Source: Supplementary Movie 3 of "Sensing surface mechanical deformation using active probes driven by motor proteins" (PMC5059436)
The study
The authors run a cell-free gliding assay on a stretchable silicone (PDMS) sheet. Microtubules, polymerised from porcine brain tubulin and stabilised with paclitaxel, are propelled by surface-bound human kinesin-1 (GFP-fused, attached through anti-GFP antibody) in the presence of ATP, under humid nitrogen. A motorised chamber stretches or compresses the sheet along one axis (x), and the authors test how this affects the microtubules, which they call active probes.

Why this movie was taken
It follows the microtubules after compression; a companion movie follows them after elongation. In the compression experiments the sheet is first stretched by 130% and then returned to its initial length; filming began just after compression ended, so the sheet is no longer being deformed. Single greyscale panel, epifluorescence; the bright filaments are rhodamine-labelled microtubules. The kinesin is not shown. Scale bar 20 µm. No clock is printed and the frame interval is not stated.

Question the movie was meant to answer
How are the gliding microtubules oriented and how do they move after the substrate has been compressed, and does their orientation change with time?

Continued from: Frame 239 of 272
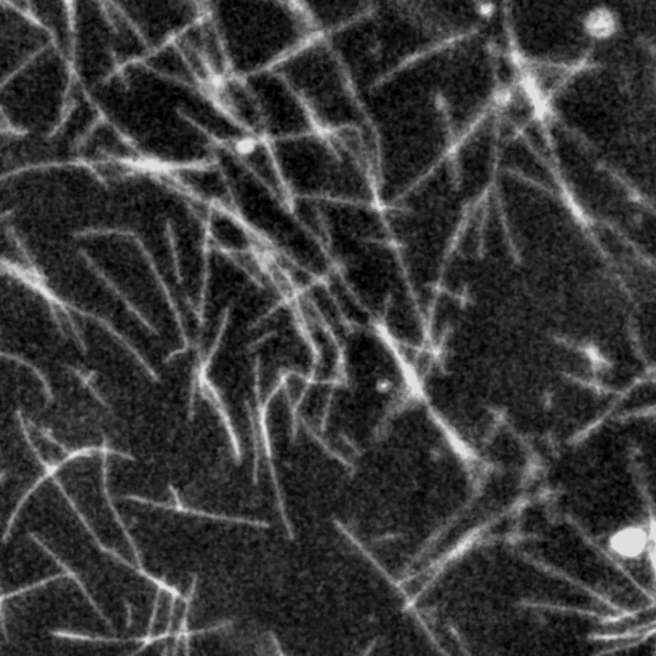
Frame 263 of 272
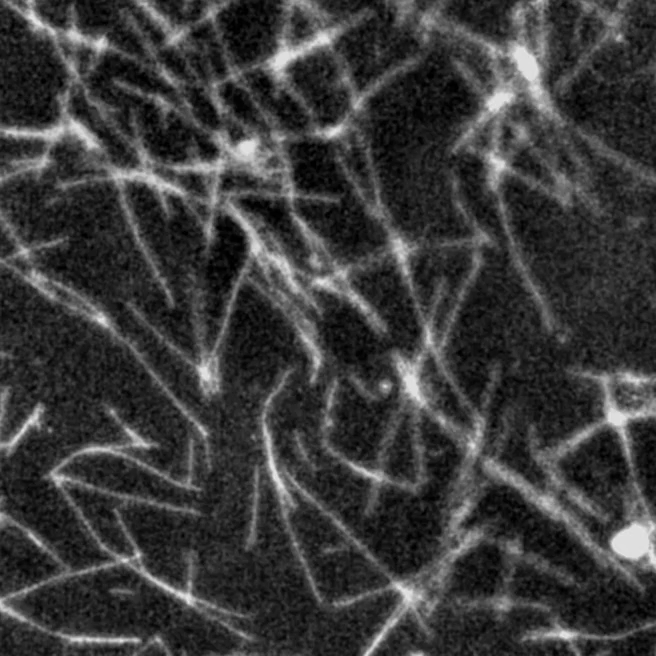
Kinesin keeps turning individual filaments, and the population keeps its oblique axis. At the lower left, the arched microtubule draws its rear up along its established curve as its front bends slightly downward, staying closer to crosswise than steep. The apparent acute fold beside it is two microtubules: a straight crosswise one glides left until its tip meets the arch's rear. Another apparent corner, left of centre, separates as its crosswise arm leaves leftward and its steep arm rises, so static corners overstate turning.

A real bend lies nearby: a filament's lower leg shortens while its upper leg extends up and right, the corner staying put, as expected if motors hold the path.

The central bundle's lower part keeps sliding down and right, its rear clearing the strands above. At the right, crosswise and steep strands meet in a new star, while at the upper right a fan collapses into a compact focus and a steep filament slides down from it. Traffic keeps remodelling, but the direction most filaments share is no longer the original one. About half now lie on the oblique slant, including at the lower left, which had stayed steep much longer than the rest of the field.

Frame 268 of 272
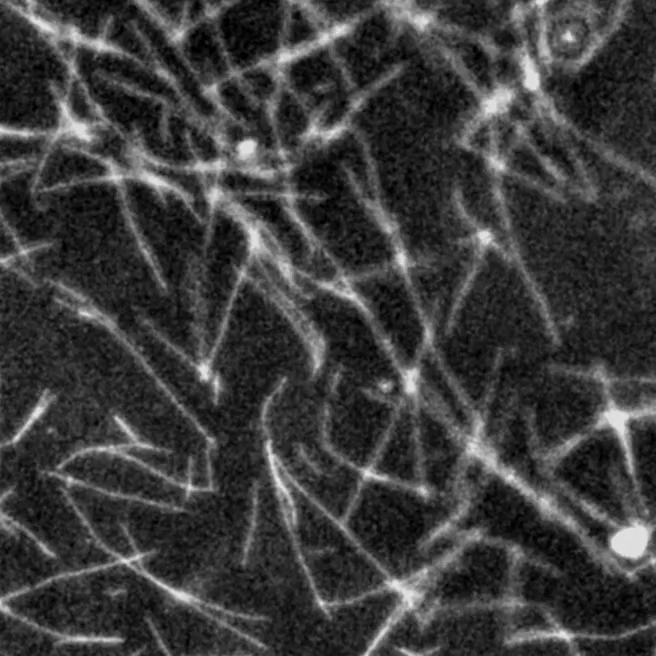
Kinesin moves filaments only about 1.5 µm in this short interval, a single gliding step, so the mixture of headings cannot change much. Roughly a third of the filaments remain near the original steep direction, about half lie on the oblique slant, and the rest run crosswise or on the opposite slant. At the lower left, a small microtubule's oblique rear shortens while its front extends crosswise, another turn away from the steep axis. Beside it, the straight crosswise filament pushes its tip past the arch's rear as a steep one withdraws down and right: three microtubules had met there. Meanwhile the long oblique filament's downward-bending front joins the arch's tip, making a new false corner.

In the centre, the gap between the two oblique bundles closes, probably because opposed fronts meet. Both ends of the lower part now shift up and left by about one gliding step, so my claim that it was simply sliding down and right was probably incomplete.

At the right, a crosswise link fades while the focus at its end brightens, probably as filaments crowd there. The upper-right foci redistribute. Since filming began the population axis has tilted by about 40°, with no sign of swinging back.

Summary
Surface-held kinesin-1 uses ATP to push paclitaxel-stabilised microtubules with the minus end leading. Each free front is probably redirected by the next motors it catches, and the rear follows the same path. Times are frame numbers, because the interval is unknown; the 272 frames hold only 57 different exposures, each repeated four or five times.

At frame 1 about 60% of the filament length lies within 30° of vertical, and some crosswise filaments are kinked. Filaments then glide about 1.5 µm per exposure throughout, with nearly equal numbers heading up and down, so plus ends probably point both ways. The first kinks largely smooth out by frame 38; buckled microtubules given ATP also straightened on compressed silicone in other work (PMC4657045). Individual turns go both toward and away from the steep axis (frames 77, 138, 239). Crossing sites, stars and bundles gather and disperse, with the central bundle packing near frame 167 and splitting by 186–239.

The steep axis does not last. The preferred direction is unchanged within error to about frame 106, has tilted by about 20° by 138, and by about 40° at 268, always counterclockwise. Each filament could have travelled about 85 µm by then, more than the 72 µm field, so most original ones have probably left.

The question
The movie answers it largely. Just after compression, microtubules lie mainly steeply, perpendicular to x if x is horizontal. In the companion movie, filaments start close to crosswise after elongation, which fits x being horizontal. They glide along their own axes without a shared direction.

Their orientation changes with time. The steep share falls from about 60% to 36%, while the oblique slant grows from a quarter to half. Overall alignment halves by frame 186 and then partly recovers around the tilted axis. The tilt reaches the upper left first and the lower left last, so it is not one bundle alone. In the companion movie, alignment falls to about a third of its starting value and does not recover.

Random steering could cause the loss: path persistence lengths of 0.1–0.5 mm are reported for gliding microtubules (PMC8866476), comparable to the distance travelled here. It would not by itself tilt the axis.

With no frames from before or during compression, this movie cannot show that compression caused the alignment. The authors' simulation shows a filament along x buckling on compression and then gliding off at a large angle, a plausible route.

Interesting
First, kinks stay in place while a microtubule slides through them (frames 138–167). Motors probably hold the path, so waviness need not mean leftover compression. I am fairly sure of the sliding, less of the cause. Speckle-labelled microtubules and varied kinesin density would test it.

Second, similar crosswise filaments cross steep ones, are deflected, or turn (frames 77, 91, 205). Free-tip length and local motor spacing may decide the outcome, and could set how fast alignment is lost. Confidence is moderate, because touching ends often mimicked corners. Sparse two-colour labelling and a range of motor densities would separate these cases.

Third, the preferred axis tilts one way rather than simply fading. Followed tips turn counterclockwise by about 1° per exposure on average, enough for the tilt, but the uncertainty nearly reaches zero; exchange of filaments or crowding along the central bundle could also do it. I am confident of the tilt in this field, not of its cause. Repeats in several fields, at low filament density and without compression, would show whether gliding itself has a handed bias.

